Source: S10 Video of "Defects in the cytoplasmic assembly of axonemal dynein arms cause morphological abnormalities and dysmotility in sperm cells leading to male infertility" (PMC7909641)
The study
The authors examine semen and airway cells from men with primary ciliary dyskinesia who carry mutations in genes for dynein axonemal assembly factors. These factors help build dynein arms, the motor complexes of cilia and flagella, in the cytoplasm before delivery to the axoneme. They use high-speed video, immunofluorescence and electron microscopy to compare sperm flagella with respiratory cilia.

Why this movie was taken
It is one of a set of sperm recordings from a healthy control and several affected men. This one shows sperm of individual OP-3141, who has a hemizygous deletion of the X-linked gene DNAAF6 (PIH1D3). Liquefied human ejaculate (10 µl) was filmed at 37°C on an inverted Nikon microscope with a 20x or 40x objective; which one was used here is not stated. Single panel, greyscale transmitted light, no fluorescent marker. About 136 frames, 720 by 480 pixels; no clock or scale bar is visible, and frame interval and playback speed are not given.

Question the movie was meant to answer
What is the motility of the sperm and their flagella in this man's sample?

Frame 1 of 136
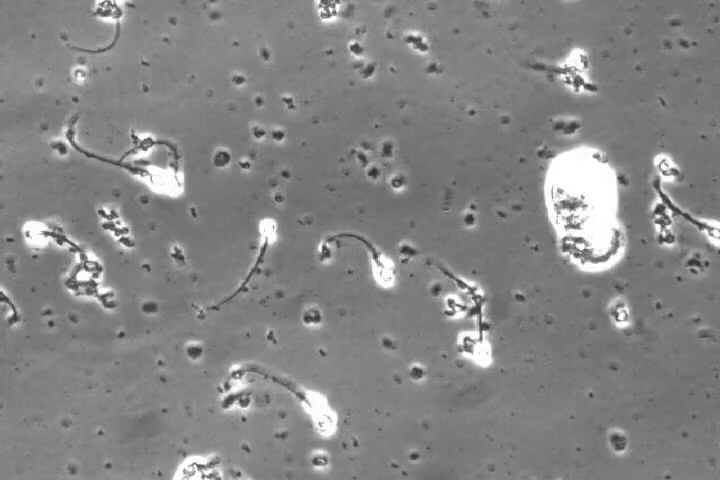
These are human sperm in liquefied semen, each a compact head carrying DNA and a flagellum meant to push it. In a normal flagellum, outer and inner dynein arms on the nine microtubule doublets burn ATP to slide neighbouring doublets; anchoring at the base and links along the axoneme turn that sliding into bends that travel toward the tip. Mitochondria in the midpiece and glycolysis along the tail supply the ATP. The arms are preassembled in the cytoplasm of developing germ cells, where DNAAF6 works with HSP90-type chaperones. This man lacks the gene, and with a single X chromosome he has no second copy, so the movie asks whether his flagella can still beat.

About ten sperm are visible, their heads phase-bright. Several flagella hold a single smooth arc and one is sharply angled, rather than showing the S-shaped wave typical of a beating tail. Elsewhere two flagella arise from one bright head region, probably two sperm stuck together, and one arches over until it meets the other's shaft. Tails look only a few head lengths long, but the bright halo enlarges the heads and thin tips may fade from view, so true shortening is uncertain. Particles cling to several tails, and the large bright body is probably a round cell or cell remnant. Such shapes would suit missing dynein arms, but a single frame cannot separate a still tail from one caught mid-beat.

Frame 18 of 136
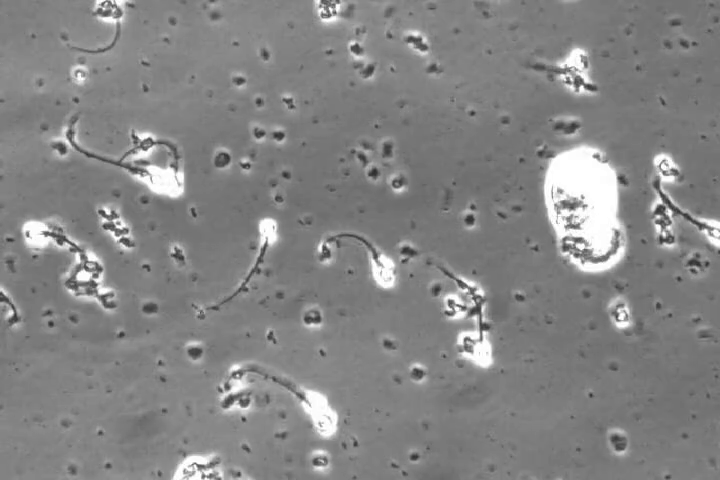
The flagella are not beating: every tail in view keeps the same bend along its whole length, and no head rocks or moves forward. The arcs noted earlier are therefore held shapes, not beats caught midway. A working human sperm tail beats roughly ten or more times a second, so successive frames should catch it in different phases, unless the recording spans only a tiny fraction of a second.

Sticking to the glass alone would not explain this, because a tethered sperm with active dyneins usually still whips its free tail and jiggles its head. Here even tails with few attached particles stay still. That fits axonemes lacking enough dynein arms to slide their doublets, as expected without DNAAF6; the static curves would then probably reflect passive stiffness or abnormal assembly. Dead or ATP-depleted sperm would look the same, and this movie has no vitality stain to exclude that.

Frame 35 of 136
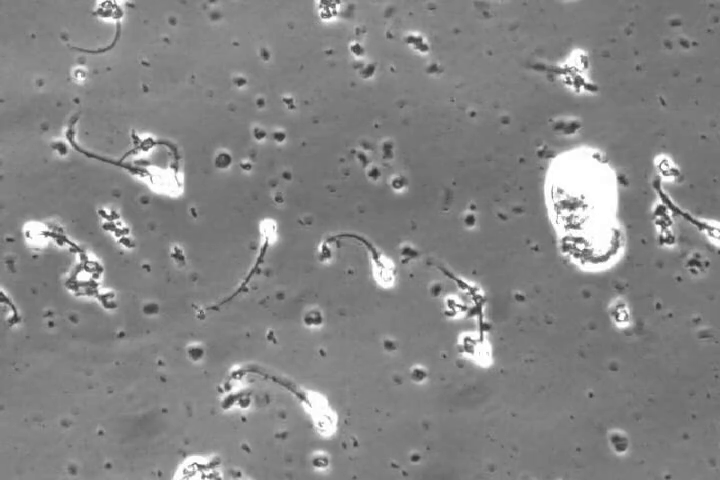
The flagella remain paralysed: no tail changes its bend, no head rocks, and no sperm advances, including the cleanly visible arched cell at the centre and its sharply angled neighbour. A few loose particles seem to creep very slightly in the same direction while the sperm stay put. If real, this is slow fluid drift past cells resting on or stuck to the glass. Debris beside the tails is not stirred either, as it would be if even part of a flagellum were beating.

The absence of even a weak twitch hints at how deep the motor defect is. In other work, axonemes lacking only outer arms often keep some slow or reduced movement, whereas losing both outer and inner arms usually abolishes beating. Complete stillness would therefore fit a failure to preassemble both arm types without DNAAF6, although this movie cannot show the arms themselves, and cell death remains possible.

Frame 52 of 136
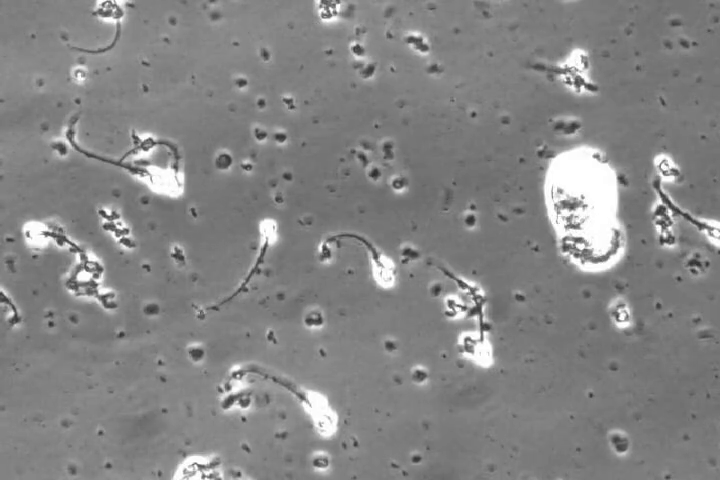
The sperm are still fully paralysed: every flagellum keeps its bend and every head its place, including the two cleanly outlined curved cells near the centre. Several loose particles have crept slightly further in the same direction, which strengthens the earlier reading of slow fluid drift. The fluid therefore moves while the sperm do not, so they are probably resting on or stuck to the glass.

What stands out is how uniform the failure is, with no single tail twitching among about ten. A whole-organism gene loss would do this: with his only DNAAF6 copy deleted, all his germ cells, whether they make X- or Y-bearing sperm, would lack the factor while building their axonemes. Death or ATP loss in an ageing sample more often leaves some cells moving, so it seems a less likely sole cause, but so few cells and no vitality stain cannot exclude it.

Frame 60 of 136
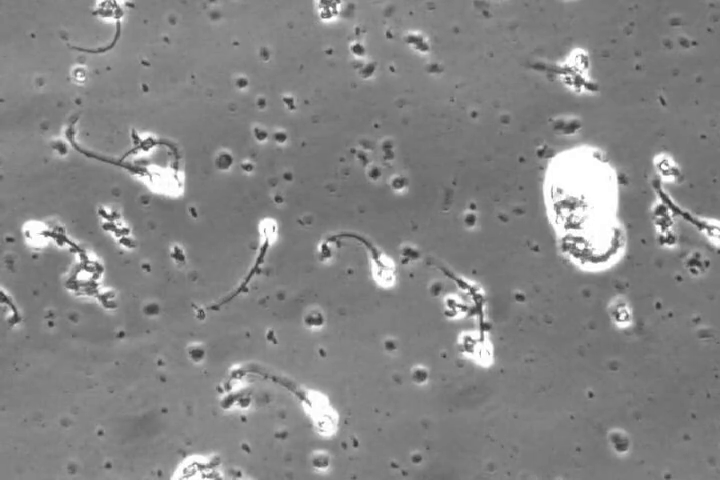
The sperm stay paralysed, and following them through nearly successive frames closes a gap in the earlier reasoning. Widely spaced frames could, by chance, catch a rhythmic beat at the same phase each time. Here the arched cell near the centre, its sharply angled neighbour and the long curved tail beside them hold the same bend throughout, with no travelling wave and no recoil of the head. In the study's control recording, healthy flagella visibly change their bend within one to three frames. If both were filmed and played at similar rates, which is not stated, eight frames are ample to show a beat, and the dyneins here are not producing enough doublet sliding to bend the tails visibly.

Some tails, such as that of the curved cell below the centre group, start to blur. The focus is being changed, and the whole field shifts slightly with it, settled specks included, so neither change is flagellar movement. This shift runs partly against the drift and hides it; measured against the settled specks, the loose particles keep creeping in the earlier direction. The stillness still fits failed dynein-arm assembly without DNAAF6, but cell death or ATP loss remains untested.

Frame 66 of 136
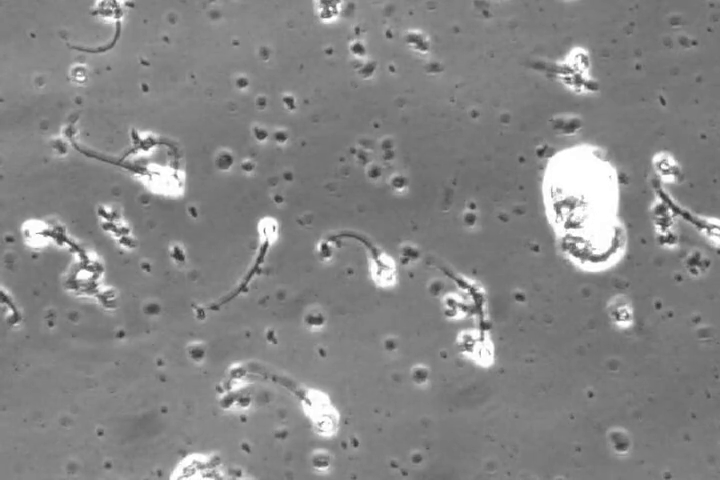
The sperm remain paralysed across these frames. The sharply angled cell near the large round body keeps its kink, its arched neighbour keeps its curve, and neither head recoils. Several tails blur further while the gently curved cell stays crisp, because the focus is still moving and the tails lie at different depths. The field shifts slightly with the refocusing; against settled specks, the loose particles still drift in the earlier direction.

The held shapes offer a small clue. In other work, sperm abruptly deprived of ATP can freeze in wave-like bends because dynein arms stay locked onto the neighbouring doublets (rigor), while axonemes without such cross-bridges tend to relax toward a straighter form. These tails show single arcs or a kink, with no clear frozen S-wave. If arms are missing, as expected without DNAAF6, something else must hold the curves, probably adhesion to the glass, clinging material or malformed tail structures. Shape alone cannot decide this, and cell death remains possible.

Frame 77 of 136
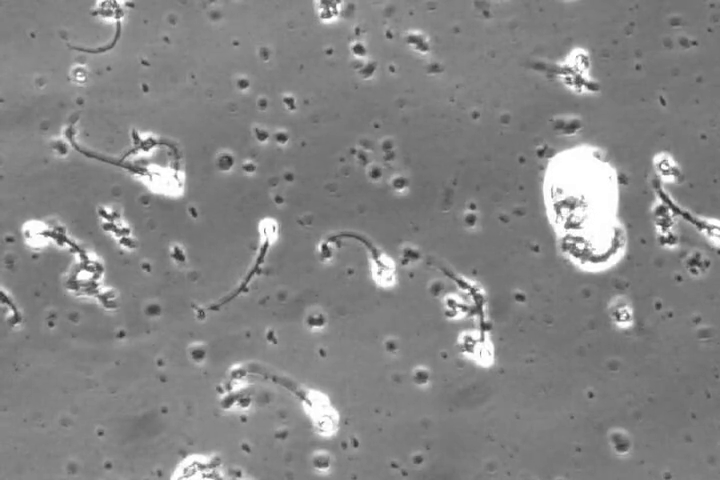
The sperm remain paralysed: no flagellum changes its bend, including the kinked cell and its arched neighbour, and no head recoils or advances. Many loose, ringed particles have crept a very small distance in the same direction, relative to the large round body and to specks settled on the glass. This supports the slow fluid drift suspected earlier, with many of the cells probably resting on or stuck to the glass.

The particles share a direction but not a speed: some creep several times faster than others and the settled specks do not drift at all. That suits a weak flow that is slowest near the glass, with some particles brushing or touching it. A beating flagellum would push the surrounding fluid back and forth and jostle particles beside it, so their smooth one-way creep is a second, indirect sign that the axonemes are doing no visible mechanical work. The tails also do not bend with the flow, but it is probably too weak to test their stiffness. Absent dynein arms remain the best fit with DNAAF6 loss, while cell death is still untested.

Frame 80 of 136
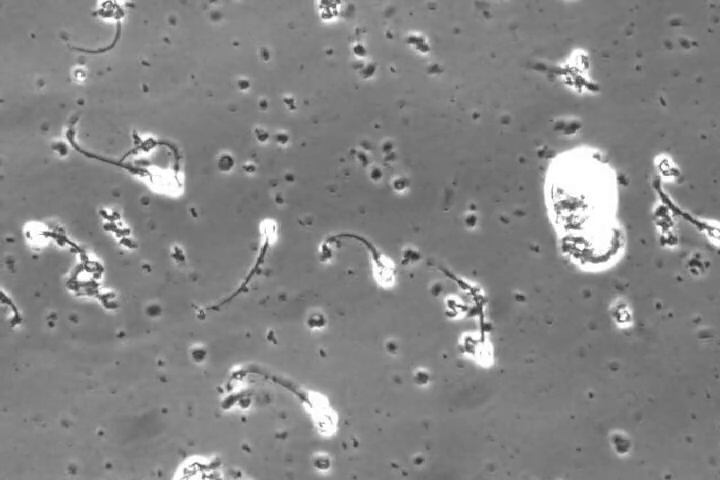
The sperm remain paralysed while the focus is moved quickly back, with no travelling bend, twitch or head recoil. The blurred tail of the curved cell below the centre group sharpens again and the whole field slips a very small distance, round body and settled specks included. Movement shared by everything cannot come from flagella or flow.

The particles stuck along several tails act as natural position markers. On the kinked cell and the gently curved cell near the centre, they keep their places relative to the head from midpiece toward tip, so no visible stretch of these flagella is bending actively, even locally.

The shared slip hides any fluid drift over so few frames. The stillness still fits axonemes without working dynein arms after DNAAF6 loss, but so short an interval cannot exclude very slow or rare twitches, and viability remains untested.

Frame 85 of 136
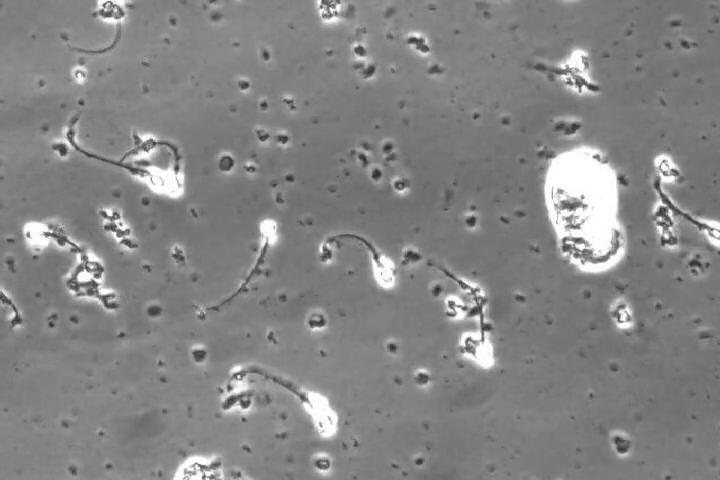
The sperm remain paralysed: across these frames no flagellum bends, twitches or passes a wave along its length, including the tail beside the large round body, and no head recoils. That tail is a useful addition because much of its shaft is cleanly outlined, yet its curve is as fixed as those of the cells near the centre. The focus is still moving: the gently curved cell's tail begins to pale while that of the curved cell below it stays crisp, so the two lie at different depths.

The small loose particles barely move apart from a slight shift shared by the whole field, which limits what this stretch can show. Free micrometre-sized particles jitter by thermal motion, so their near-stillness probably means either that little real time passed or that many are resting on the glass. The case for paralysis therefore rests more on the unchanged bends across the whole recording so far than on these few frames. Failed dynein-arm assembly without DNAAF6 still fits best, with cell death untested.

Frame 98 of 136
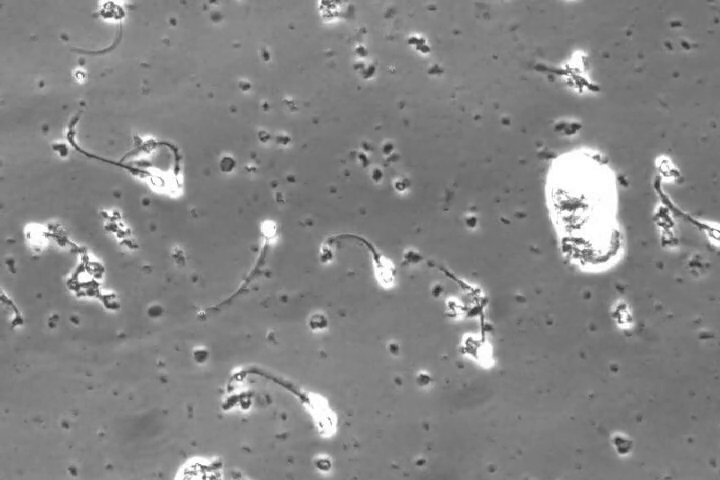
The sperm remain paralysed: no flagellum changes its bend and no head rocks or advances. The gently curved cell near the centre and the thin-tailed cell at the upper edge look paler along their tails, but their curves are unchanged, so this is a focus shift rather than movement.

The fading offers a clue to depth. The gently curved tail and some settled specks fade together, whereas the curved cell below the centre group, the long tail of the joined pair and many drifting particles stay sharp. The flagella therefore lie at different depths, and some are probably not pressed flat against the glass. The kinked cell supports this: since the start it has slid a small fraction of a head length with the drifting particles while keeping its kink, as a passive object would. Adhesion along the whole tail then becomes a weaker general explanation for the stillness, and some tails that looked short may simply leave the focal plane.

Loose particles keep drifting slowly in the earlier direction, relative to settled specks. Failed assembly of dynein arms without DNAAF6 still fits best, with viability untested.

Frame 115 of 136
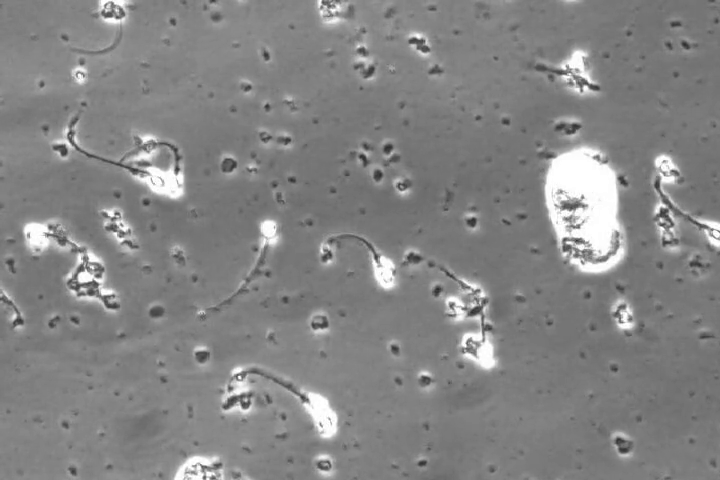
The sperm remain paralysed: the kinked cell, its arched neighbour and the gently curved cell beside them keep their bends throughout, and no head rocks. With the focus now steady, several loose ringed particles near them keep drifting slowly in the earlier direction, while others, including some near the large round body, hardly move, probably because they have settled on the glass.

These motionless cells still reached the ejaculate. That fits what is known from other work: testicular fluid flow, smooth-muscle contraction and ejaculation carry sperm through the male tract, with motile cilia stirring the efferent ducts so that sperm do not clump [PMC8834061]. DNAAF6 loss could impair those cilia too and lower sperm output, but one field cannot show sperm count, and one reported man with a DNAAF6 variant had immotile sperm at normal concentration [PMC12755853]. Swimming mainly matters later, in the female tract and at the egg, so lasting paralysis would probably prevent natural fertilisation.

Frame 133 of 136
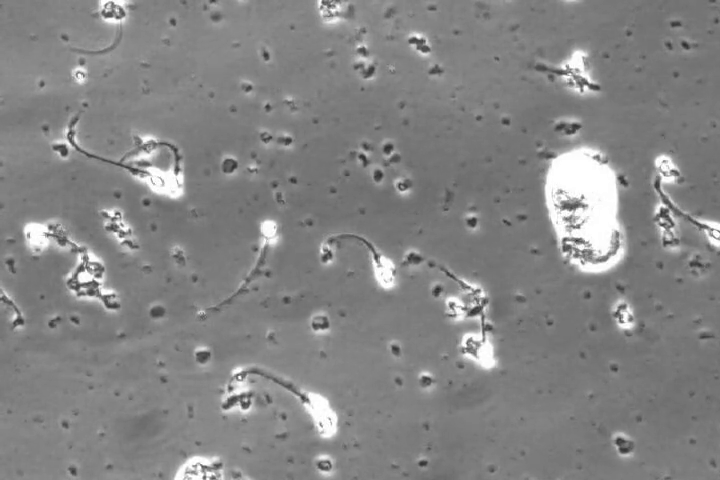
The sperm stay paralysed almost to the end of the recording: the kinked cell, its arched neighbour and the tail beside the large round body keep their bends, and no head rocks or advances by itself. Loose particles go on drifting in the earlier direction at much the same slow pace, while settled specks stay fixed. The fluid therefore still moves, and real time still passes, around flagella that do nothing.

The movie's answer is therefore no visible motility in this field, neither forward swimming nor beating in place. In other work, all five tested men with mutations in this gene had static flagella [PMC5309803], and electron microscopy of another man's sperm tails found both outer and inner arms absent [PMC12755853]. That fits flagella whose dynein arms were never properly built, so the doublets cannot slide enough to bend the tail. The movie shows the failure but not its cause. A vitality test would show whether these cells are alive, and adding ATP to membrane-stripped sperm would help separate missing or inactive motors from lack of fuel. Immunofluorescence and electron microscopy, which the study also uses, can show whether the arms are there.

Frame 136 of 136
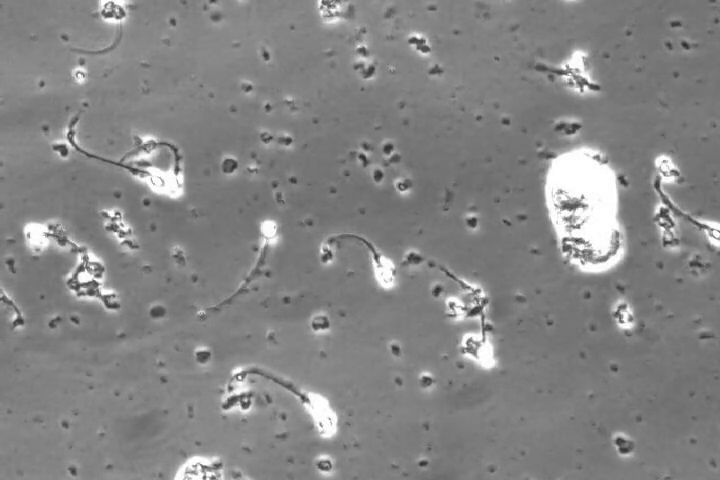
The sperm end the recording still paralysed: no flagellum bends and no head rocks or advances over these last frames, and the loose particles show no clear drift in so short an interval.

The two flagella that meet at one bright head region are a useful check. Two separate outlines now show within that region, so this is probably two sperm stuck together, though a single two-tailed sperm is possible. If either axoneme were generating bends, it should tug the shared head region and shake its partner, yet both tails and the heads hold still. That adds a little to the evidence that the motors do no visible work, unless the pair is also glued to the glass.

The sample's visible phenotype is therefore immotility, consistent with failed dynein-arm preassembly without DNAAF6; cell viability and the arms themselves remain unseen here.

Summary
Sperm swim when axonemal dynein arms burn ATP to slide neighbouring microtubule doublets, and structural constraints turn that sliding into travelling bends. Developing germ cells preassemble these arms in their cytoplasm with help from factors such as DNAAF6, which this man lacks.

About ten sperm are visible. From frame 1 to frame 136 they keep their single arcs or kinks. No wave, twitch, head rocking or self-driven progress appears. The focus is changed between about frames 53 and 98, which blurs or pales some tails and shifts the whole field slightly, but their curves are unchanged. The tails respond differently to refocusing, so they lie at different depths.

Measured against specks settled on the glass, many loose particles drift steadily in one direction, the fastest by nearly half the length of a haloed head, while others move less or not at all. The kinked cell slides by roughly a tenth of a head length in a similar direction with its angle unchanged, as a passive object would. Real times are unknown, so no speed can be given.

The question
The sperm in this field show no visible motility, neither forward swimming nor beating in place. The movie answers this clearly for the cells shown: frames 1, 52, 77, 98 and 136 show the same bends, while drifting particles show that time passed and the fluid moved. In the study's control recording, healthy flagella visibly change their bend within one to three frames. The result agrees with other work, in which five tested men with mutations in this gene all had static flagella [PMC5309803].

It answers only partly for the man's whole sample. One field of about ten cells gives no reliable percentage, and because the frame intervals of this movie and the control are not given, rare or very slow twitches remain possible. It does not show the cause. Missing dynein arms fit DNAAF6 loss, but viability, ATP and the arms themselves were not seen.

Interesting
1. Visible tails look only about three to five haloed head lengths long. Visible control tails are only slightly longer, at about four to five, so much of the shortness probably comes from bright halos and faded tips. Some real shortening remains possible, because short and coiled tails were reported in another man with a DNAAF6 variant [PMC12755853]. Confidence is low. Focal stacks, scaled tail measurements against controls, and electron microscopy would test it.

2. Particles and clumps cling to many tails. They could be seminal debris, bacteria or retained cytoplasm, and a still tail may simply fail to shed them. The attachment is fairly certain, its meaning is not. Membrane, DNA and bacterial stains would help, as would comparing immotilized control sperm in the same plasma.

3. Two flagella meet at one bright head region, within which two outlines show late in the movie. This is probably two sperm stuck together, by debris or antisperm antibodies, though one two-tailed cell from faulty division of germ cells is possible. Confidence is low to moderate, from one example. DNA and centriole labelling, an antibody test and counts over many fields would separate these.

